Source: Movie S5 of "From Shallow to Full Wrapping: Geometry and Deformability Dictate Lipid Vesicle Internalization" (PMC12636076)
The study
The authors use giant unilamellar vesicles (GUVs), synthetic lipid-membrane sacs without cells, to study how a large vesicle interacts with and wraps a smaller one. A non-adsorbing polymer, polyacrylamide, makes the membranes adhere by depletion. They combine confocal microscopy with simulations of adhesion and membrane bending.

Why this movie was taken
It belongs to a test of light control. The GUV membranes contain azo-PC, a photoresponsive lipid that isomerizes under UV and changes the membrane area. One large and one small vesicle are filmed by confocal fluorescence, in a single greyscale panel. The signal is membrane fluorescence (dye not named in the main text); it is brighter where two membranes overlap. A printed clock runs from 0.0 to 24.5 s; a "UV on" label, absent in the first frame, is present in the last. Scale bar 15 µm.

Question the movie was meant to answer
Does UV illumination change the shapes of the two vesicles and how they are arranged relative to each other, and if so, how and when?

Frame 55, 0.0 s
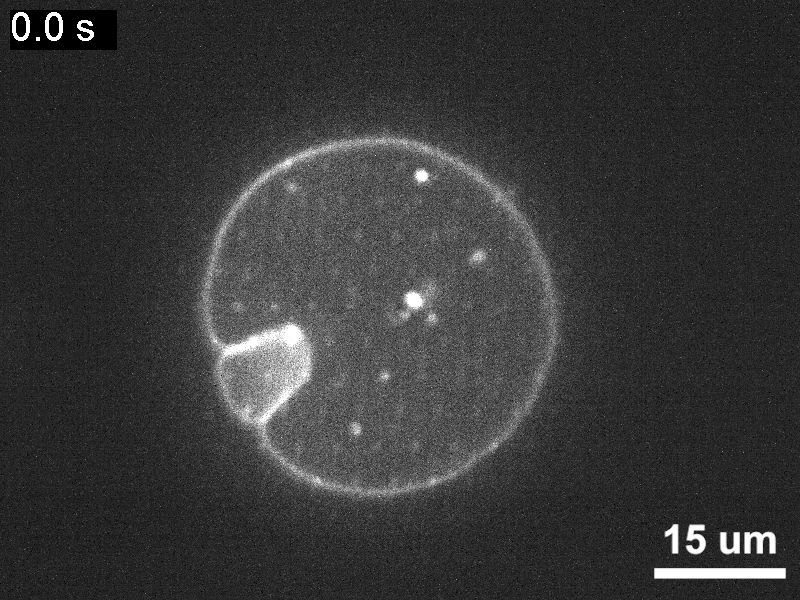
Two synthetic vesicles, with no cells or proteins, are held together here in partial wrapping: the large one has folded its membrane around much of the small one but has not closed over it. Polyacrylamide creates the attraction, because bringing the membranes together frees volume for the polymer. Wrapping gains adhesion energy but costs bending, and it needs spare membrane area that a tense vesicle lacks.

The small vesicle, roughly 10 µm across, sits in a pocket of the roughly 40 µm one. Its inward-facing sides are bright, as expected for two apposed bilayers, while its outward cap is as dim as a single membrane. That places it outside the large vesicle's lumen, with its cap still exposed. The membranes meet at sharp kinks, and adhesion has pulled the small vesicle into a blunt wedge with nearly straight sides. The large vesicle is almost circular, so it probably has little slack left, which may be what stalls wrapping. The bright spots in its interior are probably lipid aggregates or tiny vesicles.

No UV label is present yet. In other work, UV turns azo-PC from trans to the bulkier cis form, expanding the membrane. The experiment asks whether such added area changes the vesicles' shapes and the extent of wrapping.

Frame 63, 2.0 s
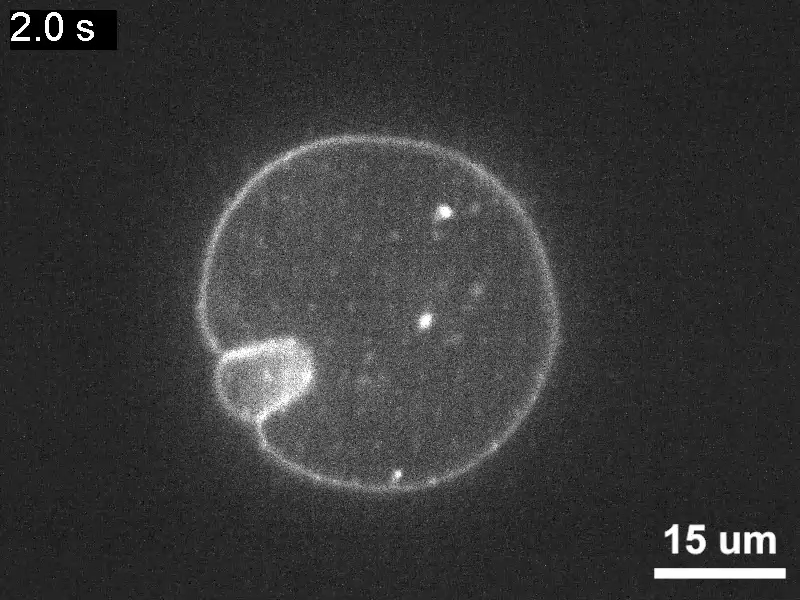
The two vesicles keep their partly wrapped arrangement, with no UV label yet, so this stretch mostly shows how the adhered pair behaves without a marked stimulus. The outward cap of the small vesicle is still dim and exposed between the two kinks, and its adhered flanks still carry the brighter double-membrane signal. The opening goes from about 9.5 to 8.5 µm, mostly within the first second, but the appearance of the inner end changes at the same time, so a different slice through the pocket explains this as well as a small gain in wrapping would.

The large vesicle's contour has become slightly less circular, flatter along the side opposite its lower pole, without visible swelling. Such soft undulation suggests its membrane has some slack, making my earlier idea that tension stalls wrapping less secure. The small vesicle's inward end looks rounder and more diffuse, probably because it tilted or shifted in depth, letting the slanted contact membrane blur through the optical section.

The bright spot at its inner corner disappeared between 0.5 and 1.0 s, most likely by leaving focus. Particles in the large lumen shift by up to a few micrometres, consistent with diffusion plus slight flow through fluid contents.

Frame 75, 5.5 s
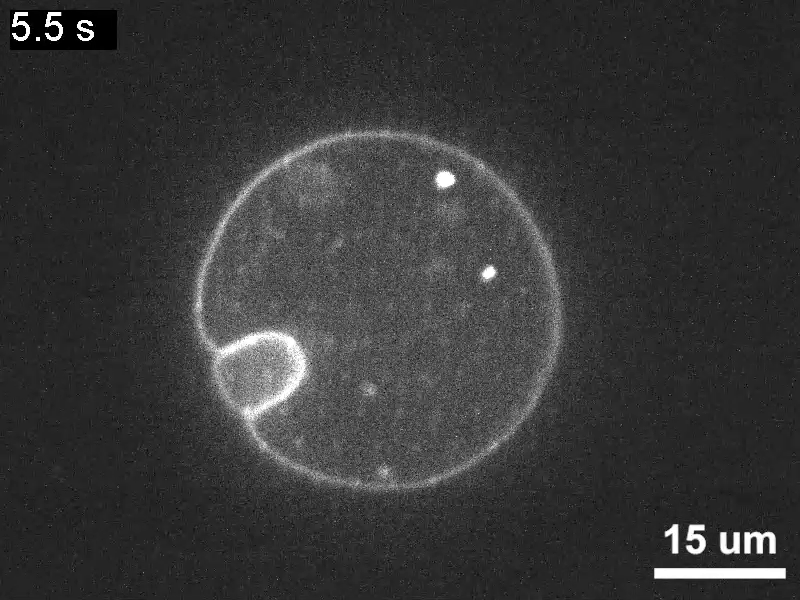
The pair stays partly wrapped, and with no UV label yet this is still baseline: adhesion holds the small vesicle in its pocket without drawing the large membrane over its exposed cap. The opening between the two kinks remains about 8 µm wide, and the cap keeps its single-membrane brightness. The whole small vesicle slides outward by about 0.7 µm relative to the large vesicle's circular outline, its cap and inner end together, so the slow baseline movement is, if anything, away from deeper engulfment.

The small vesicle's inner end, blurred at 2.0 s, sharpens by 2.5–3.0 s into a continuous bright dome and then holds that form. This quick recovery supports the tilt or depth shift I suggested, rather than loss of adhesion. The double-membrane contact now appears to run unbroken from kink to kink.

The large vesicle's flattened side has rounded out again, so the flattening was probably a passing undulation. Its membrane may have a little slack, but apparently not enough, or not enough net energy gain, to complete wrapping. Lumen particles keep moving and change brightness as they pass through the focal plane, so individual ones cannot be followed reliably.

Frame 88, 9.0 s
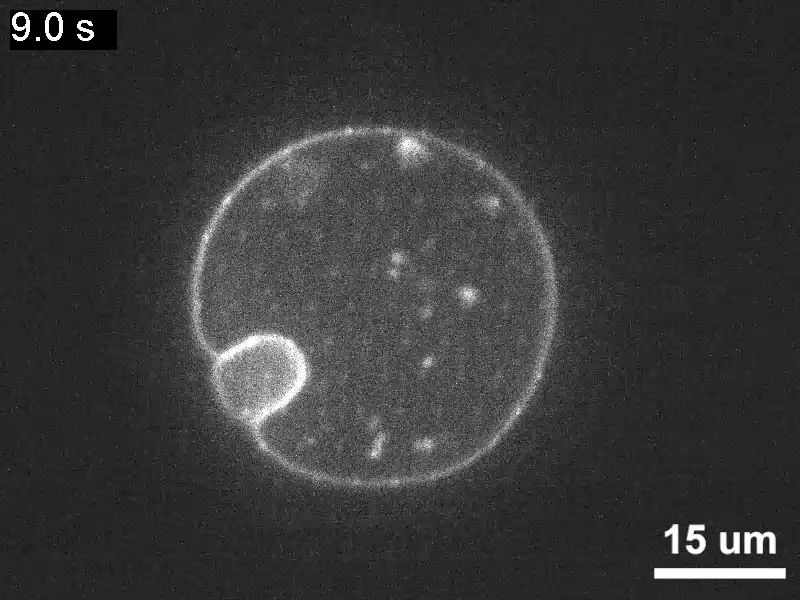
The pair is still in partial wrapping with no UV label, but the balance between adhesion and membrane stiffness is showing small changes of shape. By 9.0 s the small vesicle looks rounder, its adhered upper flank more arched than the nearly straight side seen at 5.5 s, and the large membrane dips inward more where it meets the vesicle. Slightly lower tension in the large membrane could explain this, since a softer membrane can curve around its partner; a small tilt or change of focal plane is an equally plausible cause. The exposed cap is still dim and the opening has not narrowed, so wrapping has not clearly advanced.

The large vesicle flattens briefly near its upper shoulder, then along its lower flank opposite the small vesicle. This recurrence supports a modest area reserve, without a measurable change in overall size. More lumen particles come into view from 8.0 s, probably carried through the focal plane by internal flow.

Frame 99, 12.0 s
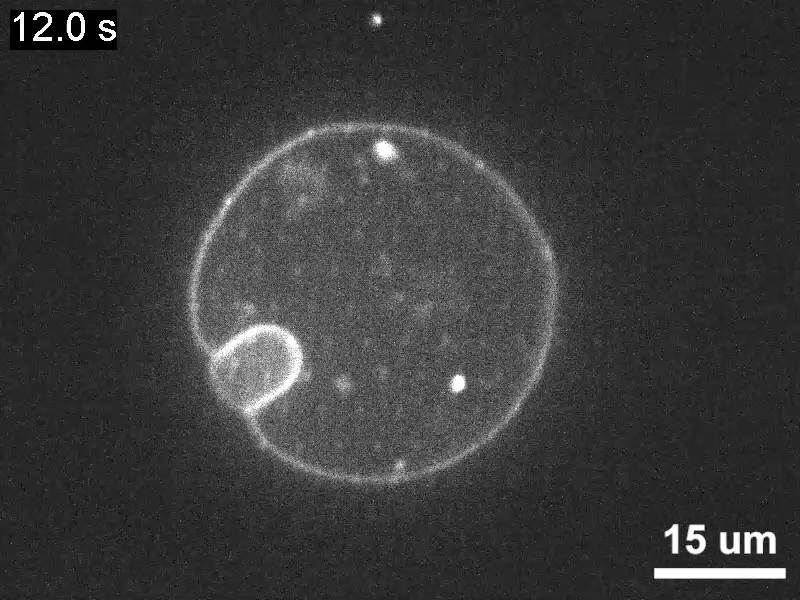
The adhered pair remains partly wrapped with no UV label yet. The small vesicle settles from the rounder outline of 9.0 s into a blunt U, with two straighter, nearly parallel adhered flanks and a rounded inner end. The rounding I noted at 9.0 s therefore was not the start of a trend; tilt, a focus shift or a passing fluctuation remains the likelier reading. The straight flanks suggest that adhesion pulls the contact taut, while bending stiffness and the small vesicle's enclosed volume keep its inner end rounded.

The exposed cap stays dim and the opening is about 7–8 µm wide, a difference too small to count as wrapping. The large vesicle becomes slightly angular near 10.5 s, then rounds up, again consistent with a small area reserve. Lumen particles come and go within half a second, so internal fluid probably keeps moving them through focus.

At 12.0 s the light level outside the vesicles rises slightly across the whole field, so UV may already have started late in this exposure. The membranes have neither dimmed nor changed shape yet, so this frame still shows the pair before its response.

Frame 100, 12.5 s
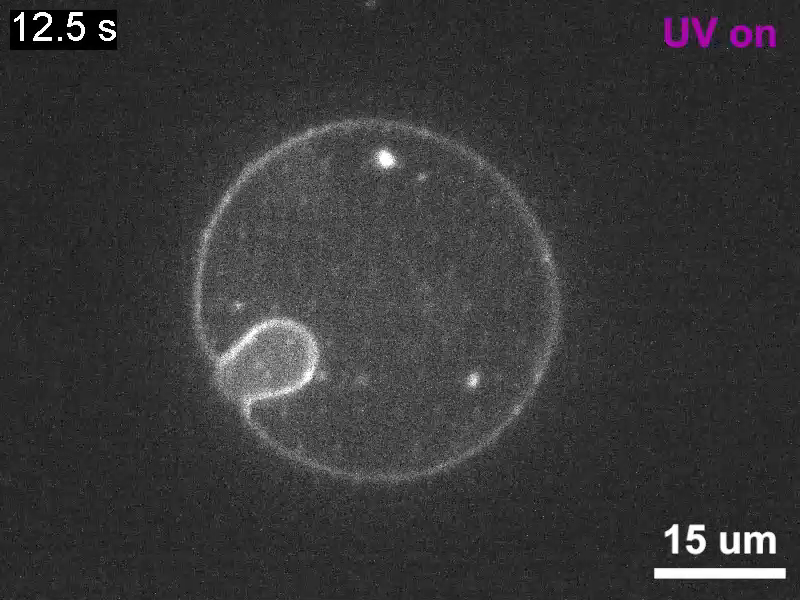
The UV label is now on, and within one frame the adhered pair changes more clearly than at any point in the baseline: the large vesicle pulls the small one deeper, and the opening narrows. The kinks close from about 7 to 5.5 µm apart. The inner end advances almost 2 µm while the cap stays level with the wall, so the small vesicle stretches by that much into a teardrop, with a bulbous inner end and a tapering neck whose lower flank now curves inward.

This fits azo-PC switching to cis and expanding both membranes; in other work azo-PC vesicles change shape under UV with a time constant near half a second (PMC10625111). Water cannot cross appreciably in that time, so new area at fixed volume becomes slack: the small vesicle can deform away from its blunt U, and the large one can supply membrane for adhesion to draw into contact. The large vesicle's diameter barely changes, as expected if the extra area goes into the pocket. A dim cap remains, so wrapping is incomplete.

All membranes dim, contact and free alike, so this is probably a dye or optical effect rather than detachment. Tilt could contribute to the shape change; persistence will test that.

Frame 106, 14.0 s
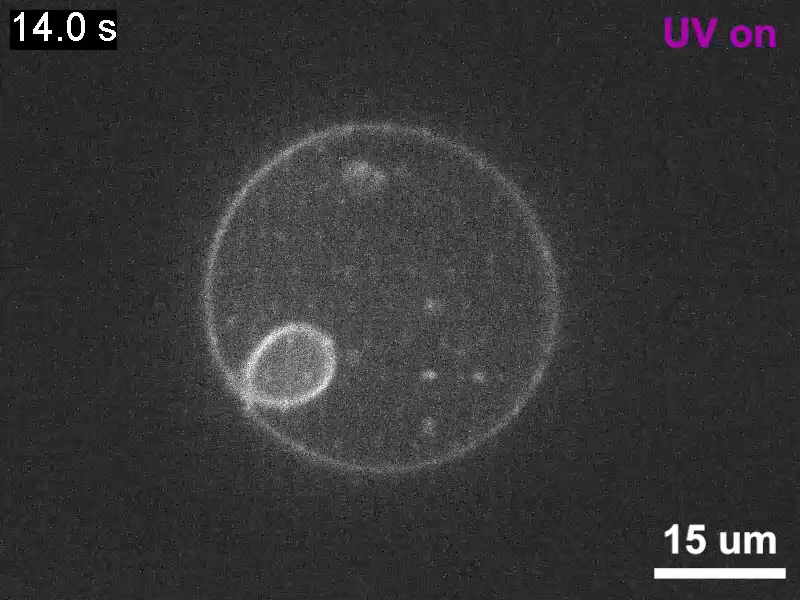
The large vesicle finishes wrapping the small one, as far as this section shows, within about 1–1.5 s of the UV label appearing, after 12 s of baseline with no net advance. By 13.0 s the opening has almost closed and the dim cap is giving way to bright membrane. By 13.5 s the small vesicle is a rounded body about 10 by 8 µm, slightly longer along the line toward its entry site, with bright double-membrane signal all around, while the large membrane runs continuously past that site. This persistence makes tilt alone unlikely and identifies the teardrop as an intermediate.

UV-generated area probably relieved the tension opposing adhesion; once the neck closed, the small vesicle could round up. Light-driven engulfment of protein condensates by azo-PC vesicles in other work takes a similar few seconds (PMC11187966). The small vesicle stays beside the large membrane at 14.0 s, probably tethered by a neck too narrow to resolve, so scission is not shown.

The large vesicle's outline narrows by about 1 µm, but a focus shift could explain this, since engulfment at fixed volumes should not shrink it.

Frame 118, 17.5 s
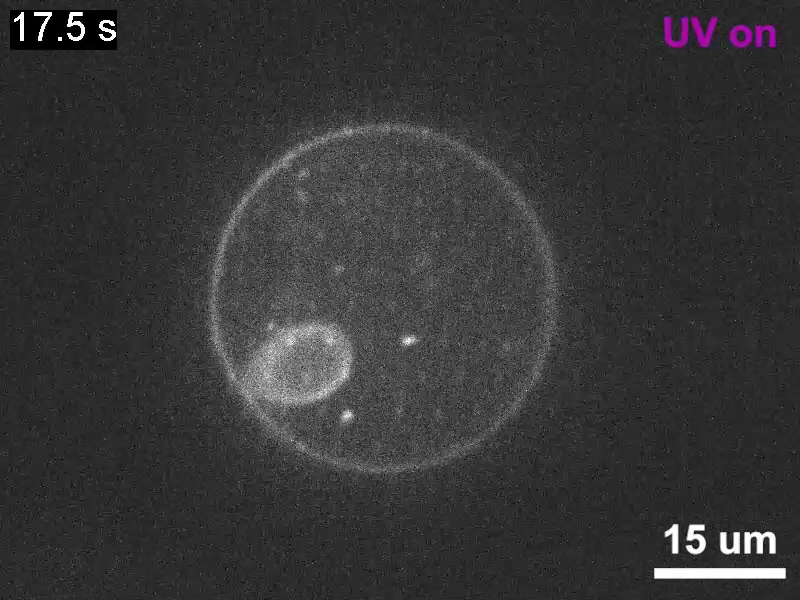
The small vesicle stays engulfed and close to the large membrane, so the fast wrapping has given way to slower rearrangement. Its inner end moves only about 1 µm farther from the wall into the lumen, while its crisp rim narrows from about 8 to 6.5–7 µm. Its wall-facing side, fairly crisp until 15.0 s, spreads from 15.5 s into a broad haze reaching the large membrane. No dim cap or open pocket returns, and no clear gap appears at the wall, so detachment is not shown.

The engulfed vesicle is probably pivoting or moving in depth around its attachment, so that membrane near the entry site slants through the optical section. The narrower rim with a longer hazy end could equally mean that it is stretching with UV-generated area, or that a fold or neck lies out of plane; one section cannot separate these.

The large vesicle stays round and its outline narrows slightly further, again possibly from a depth shift. Bright spots come and go on the small vesicle's rim from 16.5 s; they may be passing lumen particles, or small membrane buds storing excess area.

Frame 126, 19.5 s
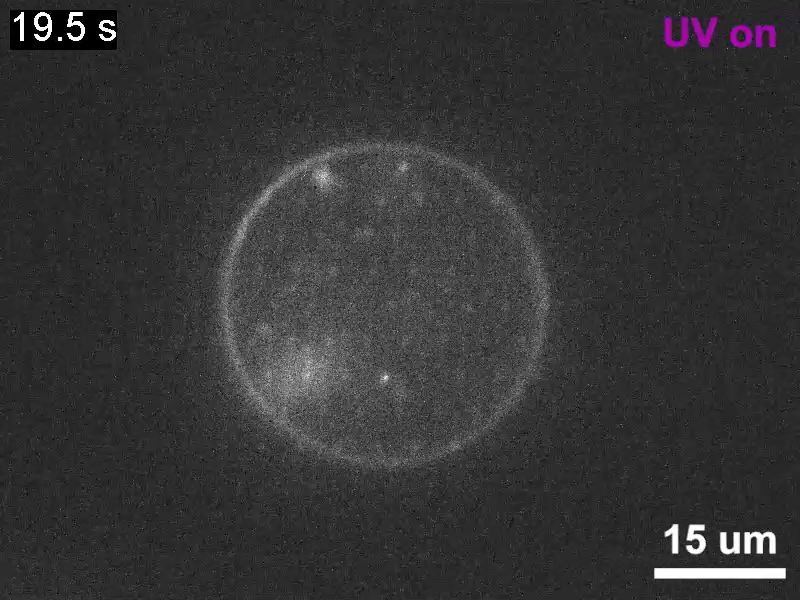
The engulfed vesicle leaves the optical section over these 2 s, most likely because the pair and the focal plane shift relative to each other in depth, not because wrapping reverses. Its hollow rim fills in from 18.0 s, becomes an evenly bright patch at 18.5-19.0 s, and by 19.5 s is only a haze, the sequence expected as the section grazes its rounded cap and then passes beyond it.

The large vesicle's outline narrows at the same time, from about 39 to 36 µm, most of it in the last half second. Real shrinkage would mean losing roughly 20% of its volume in 2 s, too fast for water crossing an intact bilayer, whereas a section about 7 µm farther from the equator gives the same narrowing. The small vesicle may also be swinging on its attachment.

The spreading haze before 17.5 s was therefore probably at least partly the start of this shift; stretching of the vesicle remains possible alongside it. No open pocket reappears, but the neck cannot be judged here, so neither continued attachment nor release is shown.

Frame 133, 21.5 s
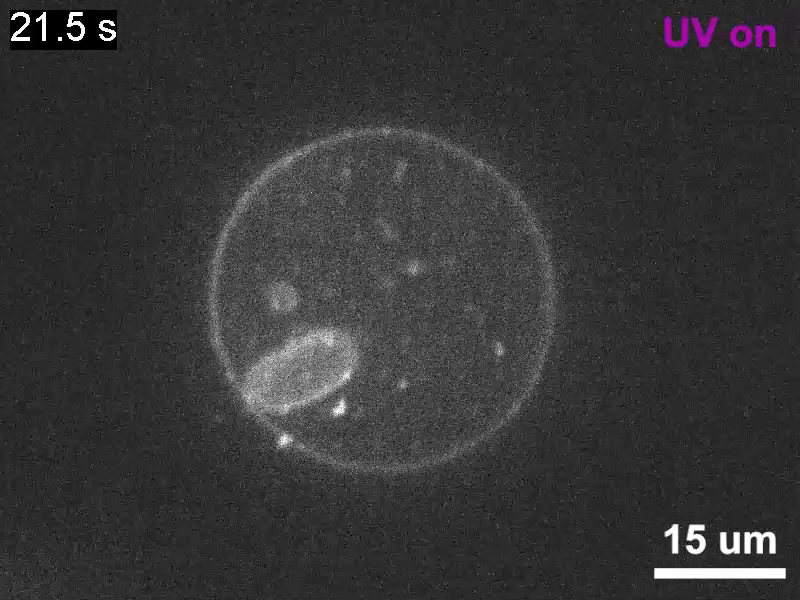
The engulfed vesicle returns to the optical section still inside the large one and against its wall, so wrapping has not reversed under UV. It is almost invisible at 20.0 s, comes back as a filled patch at 20.5-21.0 s, then as a hollow bright rim, reversing its earlier disappearance. The large vesicle's outline is narrowest, about 35 µm, at 20.0 s, exactly when the small one is missing, and widens again to about 39 µm; this supports the depth shift and argues against volume loss.

The small vesicle now looks like an ellipse about 13 by 6-7 µm from rim to rim, instead of the roughly 10 by 8 µm body seen at 14.0 s. At similar volume, the longer prolate shape needs several percent more membrane, which azo-PC expansion could plausibly supply: up to about 20% in vesicles rich in azo-PC (PMC10625111). Tilt or an off-centre section may exaggerate the change, or may have hidden a long axis earlier.

Its tapered end still meets the wall, suggesting a tether or adhesion, but no neck is resolved. The faint 3-4 µm body beside it in the lumen is probably another vesicle drifting into focus; budding is not shown.

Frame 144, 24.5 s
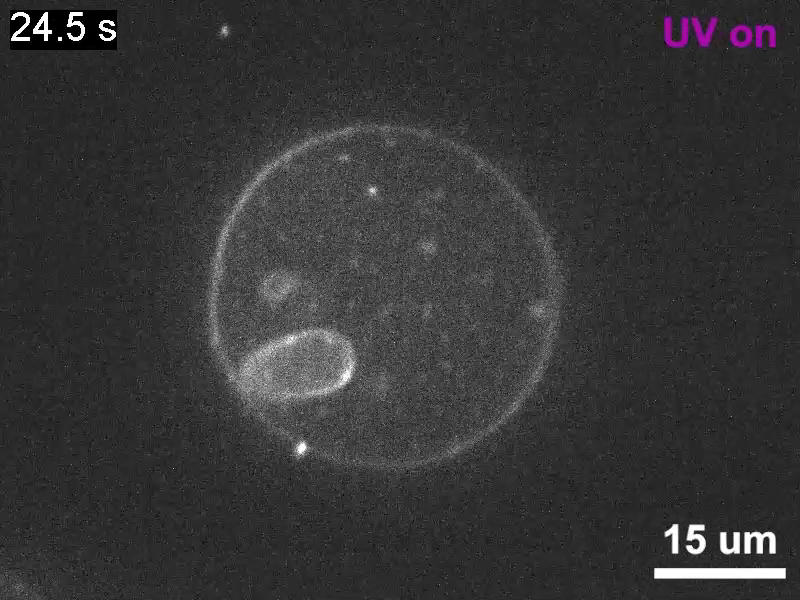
The large vesicle keeps the small one fully inside 12 s after the UV label came on, and the pair now mainly reorients. The engulfed vesicle swings from about 27° to about 10° from horizontal by 24.0 s and stays near that angle, while its outer end stays at the wall and moves about 2.5–3 µm along it. Lumen flow or thermal motion probably drives the swing; in a fluid bilayer, a neck or adhesion site can slide without breaking. The wall end is hazy at 24.5 s, so neither a neck nor scission is shown.

Its elongated shape, roughly 12–13 by 6–7 µm from rim to rim, persists through this rotation with a crisp inner rim, making real elongation likelier than a sectioning artefact. Excess area at nearly fixed volume would favour such a prolate shape. The large vesicle stays round, about 39 µm across, still some 4% narrower than before UV, which a section off its equator could explain.

The small body nearby resolves into a ring, supporting a separate lumen vesicle. Overall, the UV-timed wrapping persists, though one pair without a dark control cannot prove that azo-PC caused it.

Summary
Two synthetic lipid vesicles, without cells or proteins, adhere because polyacrylamide gains volume when their membranes meet. Adhesion draws the large membrane around the small vesicle; bending and membrane tension oppose it. From 0.0 to 12.0 s the pair stays partly wrapped: the contact is bright with doubled membrane, the small vesicle's outer cap stays dim, and the opening, near 9.5 µm in the first frame, then stays about 7-8.5 µm wide. The small vesicle drifts about 1 µm outward, so nothing in the baseline leads toward engulfment.

At 12.5 s, the first frame labelled UV, the opening narrows to about 5.5 µm and the small vesicle stretches almost 2 µm into a teardrop. By 13.5 s it is a rounded body inside, bright all around. Azo-PC switching to cis probably added area faster than water could cross, creating slack that adhesion spent on wrapping.

The pair then shifts relative to the focal plane, so the small vesicle nearly vanishes at 19.5-20.0 s. It returns by 21.5 s, still enclosed, and stays elongated and near the wall to 24.5 s.

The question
Yes: partial wrapping becomes apparently complete engulfment within about 1-1.5 s of the UV label, and the small vesicle changes from a blunt U to a teardrop, then a rounded body of about 10 by 8 µm, then an ellipse of roughly 13 by 6-7 µm. The large vesicle stays nearly round. A faint rise in background light at 12.0 s suggests UV began late in that exposure, up to half a second before the label.

The movie answers whether and when clearly for this pair: 0.0-12.0 s give the baseline, 12.5-13.5 s the transition, 21.5-24.5 s its persistence. It answers how only partly. Added area is inferred, not measured; one optical section cannot show whether the neck closed or split; and one pair has no dark or azo-PC-free control. In other work, UV left the area of vesicles without azo-PC unchanged (PMC10625111), and the paper's other UV movie also shows a small vesicle pushed deeper after UV, both of which favour the azo-PC explanation. The large vesicle's narrowing, to about 35 µm at 20.0 s, probably reflects depth.

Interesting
1. The engulfed vesicle looks strongly elongated late, but only slightly so at 13.5-14.0 s. It may hold more area than a sphere of its volume needs, or a tilted long axis may have hidden the shape earlier: its rim was already narrowing, with a long hazy end, at 16-18 s. Moderate confidence in elongation, low in its delay. Fast three-dimensional imaging would give area and volume; blue light, which returns azo-PC to trans, should round it.

2. The engulfed vesicle's outer end stays at the wall while its body swings and that end slides about 3 µm. A narrow neck may link the two membranes, or adhesion alone may hold them. High confidence in proximity, low in a neck. Labelling the two membranes with different dyes, or bleaching one side and looking for exchange, could help.

3. All membranes dim at UV onset, contact and free alike. The free membrane loses roughly 40% of its displayed signal above background within about 1 s and then holds nearly steady to 24.5 s; the paper's other UV movie shows a similar step. A step with a plateau fits quenching by cis azo-PC or another switch-like optical effect better than progressive bleaching, and dilution alone should be smaller. High confidence in dimming, low in its cause. Azo-PC-free vesicles under UV, and recovery under blue light, would separate these.

